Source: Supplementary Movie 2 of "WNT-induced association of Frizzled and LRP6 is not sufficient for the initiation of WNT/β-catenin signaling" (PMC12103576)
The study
The authors use energy-transfer assays, signalling readouts and single-molecule imaging to test how the WNT receptor Frizzled 5 (FZD5) and the co-receptor LRP6 behave at the cell surface with and without different WNT ligands.

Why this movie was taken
It is the basal, untreated condition. A live CHO-K1 cell transiently expresses SNAP-FZD5 (labelled with SiR-647) and Halo-LRP6 (labelled with R110) at low density, imaged by two-colour TIRF microscopy at 37 °C. The movie is not the raw fluorescence but the computed single-particle tracks from Supplementary Movie 1, on white, in one panel. Magenta: FZD5 traces; green: LRP6 traces; blue: stretches scored as the two moving together. Images were acquired every 33 ms, 400 per sequence; this file has 100 frames and is said to play in real time, so the time per file frame is unsure. No clock or scale bar is visible in the frames supplied.

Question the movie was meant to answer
Without added WNT, how do individual FZD5 and LRP6 molecules move in the membrane, and how often and for how long are they found together?

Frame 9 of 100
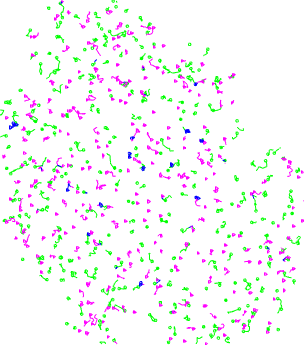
The receptors filmed here are the two halves of the WNT sensor in the plasma membrane of a CHO-K1 cell: FZD5, a seven-pass receptor that binds WNT through its extracellular cysteine-rich domain, and LRP6, a single-pass co-receptor. From other work, WNT bridges the two, Dishevelled and Axin gather beneath them, and LRP6 is phosphorylated, which protects β-catenin from destruction. No WNT has been added here, so the experiment asks how each receptor diffuses at rest and whether the two meet without a ligand to hold them.

At this moment both receptors are dispersed across the imaged membrane, roughly 250 FZD5 and a similar number of LRP6 molecules or small assemblies, without large-scale segregation, and most travel apart. Some LRP6 and FZD5 molecules have left extended, wandering paths, while others have barely moved or have only just begun to be tracked. Only about a dozen pairs are scored as moving together now; other short shared marks record contacts already over. A pair's current position is drawn as two overlapping symbols (a triangle for FZD5, a circle for LRP6), so a compact blob means a pair is joined now and does not by itself show confinement. Chance crossing, weak direct affinity, joint trapping in a clathrin-coated pit or cortical corral, or WNT made by the cell itself could each explain these contacts; their persistence will help separate lasting association from chance encounters.

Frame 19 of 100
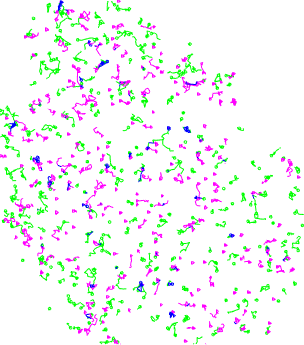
FZD5 and LRP6 keep meeting and parting without added WNT, and the pairs differ in lifetime and mobility. Near the cell's left edge a joint site breaks up by frame 12: two FZD5 molecules walk away from it, one downward and one to the right, leaving LRP6 tracked nearby. In the left-central part of the cell a pair forms at about frame 12 and stays local through frame 19. In the lower middle a second LRP6 joins an already paired FZD5 for about two frames, then leaves at frame 13 and is still tracked moving off, while joint movement goes on at the original spot. One FZD5 can therefore be visited by more than one LRP6. Pairs in progress rise slightly, from about a dozen to a little under twenty, still a small minority.

Some pairs also travel. In the upper part of the cell, one that arises at about frame 15 lays down an elongated shared path, and a pair at the centre runs downward in a few long steps from about frame 13, parting by frame 18. A fixed pit cannot easily explain these runs, which suit weak association, a shared mobile membrane domain, or two receptors diffusing side by side by chance. Some other track endings may be bleaching or lost detection rather than separation.

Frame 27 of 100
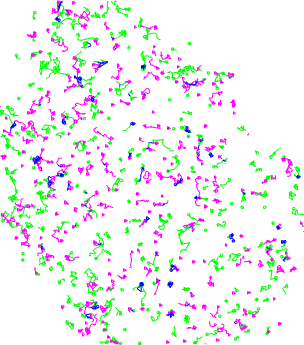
FZD5 and LRP6 continue to pair reversibly, and some individual encounters can now be followed from start to finish. In the left-central part of the cell, an FZD5 molecule is joined by LRP6 for about two frames, around frames 24–25, then moves on. Its path now carries only a short shared stretch in the middle, so here pairing truly ended rather than FZD5 simply disappearing. Nearby, another pair forms and stays local through the end of the interval, while a small pair in the lower right keeps adding joint steps in place. Lifetimes therefore differ, perhaps because chance crossings are mixed with weak binding or co-confinement.

Shared stretches remain drawn while a track continues. The elongated one in the upper right, for example, has stopped growing and is history. Counting only the pairs still stepping together, about twenty are joined at a time, little changed from the previous interval, so no overall rise in pairing is evident.

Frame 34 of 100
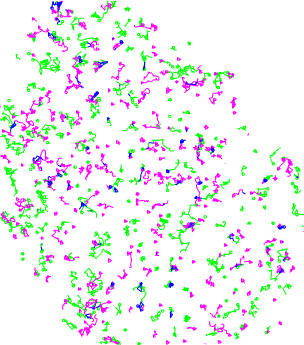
LRP6 and FZD5 still associate only transiently, and one separation is now seen with both partners tracked. Just above the cell's centre, a nearly stationary FZD5 has been joined by LRP6 for about four frames. At frame 29 LRP6 steps away and FZD5 stays put, so bleaching of either dye cannot explain this ending. In the upper middle, a local pair makes one short run together before only LRP6 adds new path; because the partner's track is lost, separation there cannot be told from bleaching or missed detection.

Some pairs last longer. To the left of the stationary FZD5, another pair forms at frame 29 when FZD5 joins a still LRP6, and it remains local while a second LRP6 passes beside it. One left of the upper middle leaves its knot and moves back and forth along a short track, and another at the upper margin keeps extending its shared path. Joint steps of this kind could reflect weak binding or a shared mobile domain, but the authors' β2-adrenergic receptor control shows such runs at least as often, so they do not establish a specific complex. The dense left-central knot thins to an open loop by frame 33, so even prolonged local pairing looks temporary. No clear net rise in pairing appears.

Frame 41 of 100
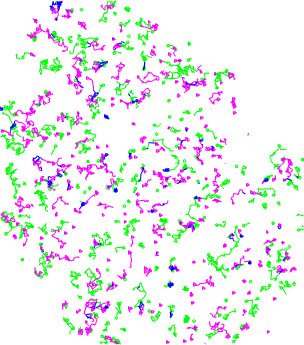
FZD5 and LRP6 now show a clear dissociation. The pair left of the upper middle, seen earlier shuttling back and forth along a short path, stays together for the first few frames. Both partners then leave the shared site by different routes, FZD5 toward the upper left and LRP6 toward the upper right. Because both are still tracked afterwards, bleaching cannot explain this ending. A weak complex letting go, or two molecules leaving the same membrane domain, would both fit, and tracking alone cannot tell these apart.

Pairing continues to be renewed: to the right of that site, LRP6 and FZD5 with separate earlier paths come together late in the interval and take a short run jointly. By contrast, a pair above and left of the cell's centre and one in the lower middle remain compact throughout, so slowed or co-confined pairs persist alongside mobile, short-lived ones. Losses elsewhere offset the gains, with no clear net rise.

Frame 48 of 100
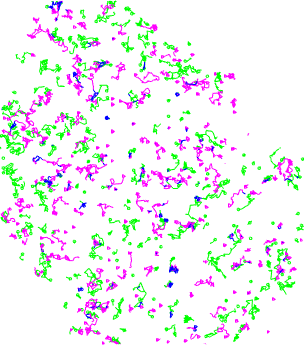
FZD5 and LRP6 remain in reversible exchange, and one site now suggests that a pair can re-form. In the upper left, an FZD5 trace already carrying an older shared stretch gains a compact knot of joint movement at one end of it, midway through the interval, and the knot persists to the end. A nearby partner may have rebound, a different LRP6 may have arrived, or a pair that never parted may have been briefly missed by tracking.

Lifetimes still differ widely. A small pair toward the left edge lasts only a few frames. In the lower middle, the upper of two local pairs keeps adding shared steps without travelling away, and the compact pair above and left of centre also stays put, consistent with a confined complex or co-trapping in one structure. Compact new pairs arise below the centre, at the lower left and right of the upper middle, while others vanish, so no clear net rise in pairing appears.

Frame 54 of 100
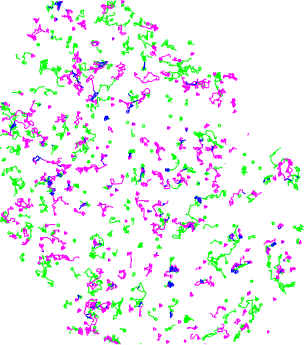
FZD5 and LRP6 are still exchanging partners rather than settling into lasting complexes. In the lower middle, the upper of the two local pairs comes apart at about frame 51: FZD5 steps out toward the lower left while LRP6 stays at the other side of the old site, and both are still tracked. Bleaching cannot explain this, so even a pair that had stayed in place for more than ten frames can let go. The dense shared patch left behind is history, not current pairing. Its lower neighbour and the isolated pair above and left of centre are still stepping together in place.

The upper-left pair that seemed to have re-formed also stays joined only briefly, ending about four frames in, while FZD5 continues, still carrying the older shared stretch. Renewed contact there did not lead to stable capture, which suits weak binding or repeated meetings within one small area. Elsewhere, an FZD5 right of the upper middle, already carrying short shared stretches, gains another from mid-interval and takes several joint steps, so repeat encounters are not unique to one site. A new joint pair appears toward the lower right and travels a little. LRP6 paths thin out near the left edge, where bleaching, lost detection or departure from the membrane are indistinguishable. Pairing shows no clear net rise.

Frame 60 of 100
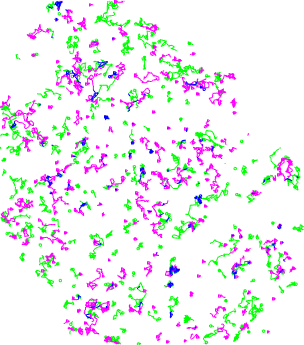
LRP6 now appears to change partners without added WNT. The LRP6 that left FZD5 toward the upper right around frame 41 reaches another FZD5 with its own earlier path. From about frame 57 they are marked as a joint pair that lasts through frame 60. The first contact therefore left LRP6 able to pair again, as expected for weak, reversible binding, though chance meetings or brief sharing of membrane domains would look the same.

In the lower middle, joint movement resumes at the upper site from about frame 57, after its FZD5 had stepped out. FZD5 and LRP6 thus meet again in the same small area, which points to something holding them near each other. The lower neighbour takes its last joint steps at about frame 56, and the isolated pair above and left of centre persists. Other encounters stay shorter: in the lower left, an FZD5 is scored with LRP6 for only two or three frames, then continues without it. New pairs appear above the centre and near the right edge, while pairs in the left-central area and lower right are lost.

Near the top, a shared stretch vanishes while its LRP6 path remains: when a track ends, its drawn history can go with it, so the joint position symbols time a separation and the stretch does not. Pairing shows no clear net rise.

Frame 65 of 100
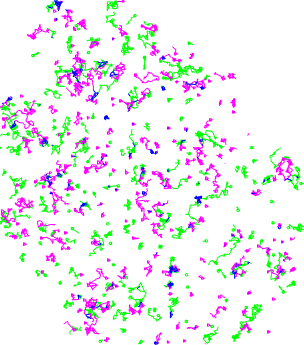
The two FZD5–LRP6 pairs that had just formed above the cell's centre now meet different fates, so two similar contacts can last for very different times. In one, LRP6 takes a short joint step by about frame 61, then continues without its partner toward another shared site just below. In the other, the joint path lengthens sideways from about frame 63, so both receptors travel together for several frames. A fixed trap would not carry them along; weak binding, a shared mobile domain or parallel diffusion by chance remain possible.

In the lower middle, the upper site parts again: at frame 64 FZD5 steps out to the left, with LRP6 still marked at the old spot. Its second bout of joint movement therefore lasted about seven frames. The lower site shows no fresh joint steps, with FZD5 and LRP6 marked side by side, while the isolated pair above and left of centre stays joined. The LRP6 that changed partners gains little further shared path after about frame 62, leaving an open loop; its second association may already be over, though separation is not resolved. The pair near the right edge also ends, and its FZD5 trace remains. New pairs form right of the upper middle and at the upper-left edge. LRP6 tracks thin along the lower margins, but pairing shows no clear net rise.

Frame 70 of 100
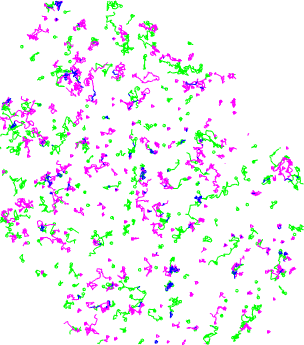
The FZD5–LRP6 pair that had stayed local above and left of centre now ends. Its joint symbol is lost at about frame 68, and only LRP6 keeps adding path beside a short shared stretch. It had been joined since about frame 29, so even this slowed or confined association is finite, although loss of the FZD5 track leaves unbinding, bleaching and missed detection equally possible. The mobile pair just above the centre adds joint steps until about frame 67, then its shared path also thins.

The LRP6 path that had joined two FZD5 molecules disappears by frame 70, while both FZD5 partners keep their traces. The two shared stretches thin together, which supports the earlier reading that a single LRP6 track joined both encounters; why it was lost cannot be told.

Pairing is renewed elsewhere. At the lower of the two lower-middle sites, LRP6 steps just outside at frames 68–69 and is joined again by FZD5 at frame 70; at the upper one, FZD5 stays apart and no new joint steps are taken. At the centre, receptors with an older shared stretch add joint path again, and new pairs appear toward the lower left and lower right from about frame 69. Gains and losses still roughly balance.

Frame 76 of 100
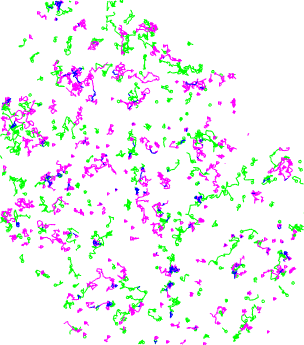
FZD5 and LRP6 give another clear dissociation, now at the lower of the two lower-middle sites. The pair leaves its compact patch, moves together toward the lower left until frame 72, then splits at frame 73: LRP6 turns left and FZD5 goes straight down, and both are still tracked at frame 76. A different LRP6 is marked at the patch they left, so this small area holds more than one receptor of the same kind. That fits a local trap or crowded compartment better than one stable complex. The upper patch is unchanged, with its FZD5 still wandering away to the left.

Most other encounters also end quickly, with FZD5 often outlasting its partner's track. Left of the upper centre, an FZD5 with a slightly older shared site is joined by LRP6 from about frame 71. By frame 76 the LRP6 path is gone, and FZD5 keeps only a thin shared stretch. Just above the centre, another pair ends at about frame 73 on a surviving FZD5 path. Bleaching, lost detection and departure from the membrane could each explain these LRP6 losses, so they do not prove unbinding.

The central pair that had resumed joint motion also thins, while a separate pair appears just below it. In the upper left, FZD5 makes only a brief joint excursion at about frame 75. Pairing shows no clear net rise.

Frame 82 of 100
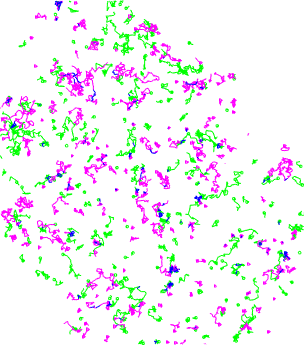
FZD5 and LRP6 still meet mostly in short bursts, and repeat contact on one FZD5 path is again evident. In the upper left, the FZD5 that made a joint excursion near frame 75 is joined again at about frames 79–80, slightly farther along; by frame 81 only a thin mark remains. At the upper-left edge, a local pair takes one short joint run by frame 80, then FZD5 remains alone. Repeated returns suit weak binding, receptors kept near each other by membrane compartments, or chance meetings among neighbours, and do not require a persistent complex.

Either partner can drop out: near the left-central cluster at about frame 78, and at the lower-right site by frame 81, the FZD5 track ends while LRP6 persists, leaving unbinding and bleaching unresolved.

The two lower-middle patches keep their shape, but that is mostly history. At the lower one, the LRP6 and FZD5 that split at frame 73 stay apart, each close by, with another LRP6 marked at the patch. At the upper one, joint marking returns at about frames 77–79 while the FZD5 that left is already far to the left, so a different FZD5 is probably involved. These places seem to receive receptors repeatedly. New pairs right of the upper middle and in the lower right offset the losses, with no clear net rise.

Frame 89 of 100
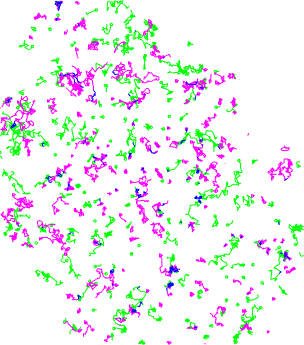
FZD5 and LRP6 now pair afresh at a place where an earlier pair has already come apart. At the lower of the two lower-middle patches, joint movement resumes from about frame 84–85. The LRP6 and FZD5 that split there at frame 73 are both still marked outside it, LRP6 until about frame 87, so a second pair is using the same small area. That points to a property of the place, perhaps a pit, corral or receptor cluster, rather than one unusually stable complex.

One LRP6 elsewhere again appears to have had two partners. Near the lower right, an FZD5 track ends at about frame 83. The LRP6 path beneath it remains, carrying a short shared mark from that FZD5, and leads to the separate paired site just above. There joint marking lasts to about frame 85, after which FZD5 is marked unpaired. Serial contact of this kind suits weak, reversible binding or chance, though a tracker's identity swap could mimic it.

Just to the left, an LRP6 path carrying only old shared stretches vanishes between frames 86 and 87; no FZD5 was left with it, so this is loss of one receptor's track. At the right edge LRP6 is lost and FZD5 remains. New contacts are brief: those right of the upper middle and right of centre at about frames 87–88 are thin marks by frame 89. No clear net rise appears.

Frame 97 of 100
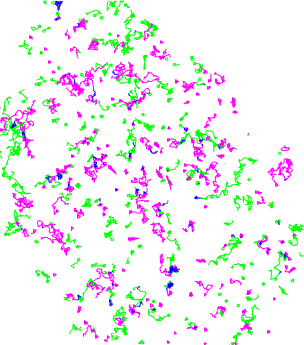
FZD5 and LRP6 keep forming finite encounters without added WNT, and several FZD5 molecules meet LRP6 again on paths that already carry older shared stretches. Just left of the centre, one FZD5 is joined at about frames 95–97. In the left-edge cluster, a pair appears near frame 94 and lengthens downward through frame 97. Nearby, LRP6 path crosses to a lower track in a few long steps, so some LRP6 remains freely mobile, unless tracking has joined two molecules.

Other meetings end. A lower-left pair lasts only about frames 93–94. Just below and left of the two lower-middle patches, a pair formed at frame 90 adds its last joint steps at about frame 94, and LRP6 is marked alone beside the old site at frame 95.

Right of the upper middle, a large LRP6 track and its shared stretch vanish at frame 97 while FZD5 remains, so bleaching or lost detection could explain that ending. At both lower-middle patches joint steps come in bouts, at about frames 90–92 and again from 95–96, with quiet frames between. The contact there is intermittent, as expected if receptors are kept close together and keep meeting. Fewer pairs are in progress than in mid-movie and fewer molecules are tracked, so pairing is not rising.

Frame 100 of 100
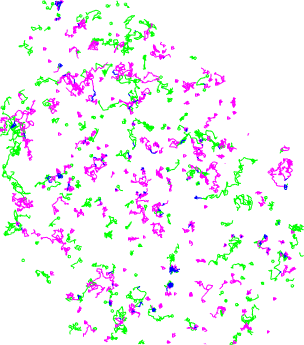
FZD5 and LRP6 end the movie still trading brief contacts. Two central FZD5 molecules that had just been joined, and the left-edge pair, keep only thin shared stretches by frame 98. The left-edge FZD5 path remains, so that capture did not last. A left-central pair joined since about frame 97 is still together at frame 100. Meanwhile a freely moving LRP6 reaches the FZD5 at the right edge, and another contact forms toward the lower right, both at frame 100 on FZD5 paths with older shared marks. A new pair appears at the upper left at frame 99. Below the centre, the local LRP6 that had been paired around frames 90–94 is joined from frame 98 by an FZD5 that walks in. How long these last is cut off by the end of the movie.

Both lower-middle patches show joint steps again in these frames. The FZD5 trace that disappears beside the upper one belonged to the receptor that left it earlier, and joint marking goes on without it, so the place outlasts any one partner. Without added WNT, most contacts are short, a few are long and local, and pairing has not risen. The authors' β2-adrenergic receptor control shows a similar number and length of contacts, so chance crossings and shared membrane compartments probably account for most of them; weak affinity or WNT made by the cell itself is not excluded.

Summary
FZD5 and LRP6 are the two halves of the WNT sensor. In other work, WNT bridges them and starts β-catenin signalling; here none was added. Throughout, both receptors are dispersed in the CHO-K1 membrane and mostly move separately, some wandering far and others staying put. About 250 FZD5 and 200–250 LRP6 are tracked early, falling to about 150 and 135, probably by bleaching. Pairs in progress, judged by joint position symbols that still move, number about 13 in frames 1–10, 23 in frames 31–40 and 7 in frames 91–100; pairs hidden under old paths may be missed. Most last only a few frames. Several part with both partners still tracked: just above the centre at frame 29, left of the upper middle at frame 38, and in the lower middle at frames 51 and 73. By frame 57 one LRP6 had apparently joined a second FZD5. One pair above and left of centre stayed local from about frame 29 to 68. Two lower-middle patches look permanent, but joint movement there comes in bouts and the partners change. Drawn shared stretches outlive the contact, so they overstate current pairing. The frames span 3.3 s if each is one 33 ms image, or about 13 s if they cover all 400.

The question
The movie answers this partly. Without added WNT, both receptors show mixed mobility, with LRP6 taking slightly longer steps in the first frames. They are together only in a minority, usually for a few frames and occasionally for tens (frames 29–68). In rough counts of joint bouts, about two thirds last three frames or fewer and under a tenth last ten or more. The same count in the authors' β2-adrenergic receptor–LRP6 control movie is nearly identical, and joint runs occur there too. In their early WNT-3A movie about 30–50 pairs are joined at a time although fewer molecules are tracked, and about a third of bouts last ten frames or more. So most basal contacts here need no specific FZD5–LRP6 affinity. This compares one cell per condition; exact dwell times cannot be read because old paths hide symbols, tracks end by bleaching or missed detection, and frame timing is unsure.

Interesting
First, the two lower-middle patches are places receptors return to. At the lower one a pair splits at frame 73, yet joint movement resumes from about frame 84 while both former partners still lie outside. They could mark a clathrin-coated pit, a cortical corral or a receptor cluster. I am fairly sure of the repeated use, unsure of cause. A clathrin marker and actin disruption would help separate these.

Second, FZD5 often fills small patches with folded path, as at the right edge in frames 60–100, whereas some LRP6 makes longer runs (left edge, frame 100). FZD5 may be more confined, perhaps by intracellular partners such as Dishevelled, but the β2-adrenergic receptor shows a similar step difference from LRP6, so this may be general to such receptors. Confidence is low; compare confinement with Dishevelled depleted.

Third, some apparently unpaired receptors hardly move. One FZD5 just above the centre, which LRP6 left at frame 29, stays within about the width of its symbol to frame 100. It may be anchored or trapped, or be a molecule stuck to the glass. I am fairly sure it is immobile. Labelled untransfected cells and a clathrin marker would test this.

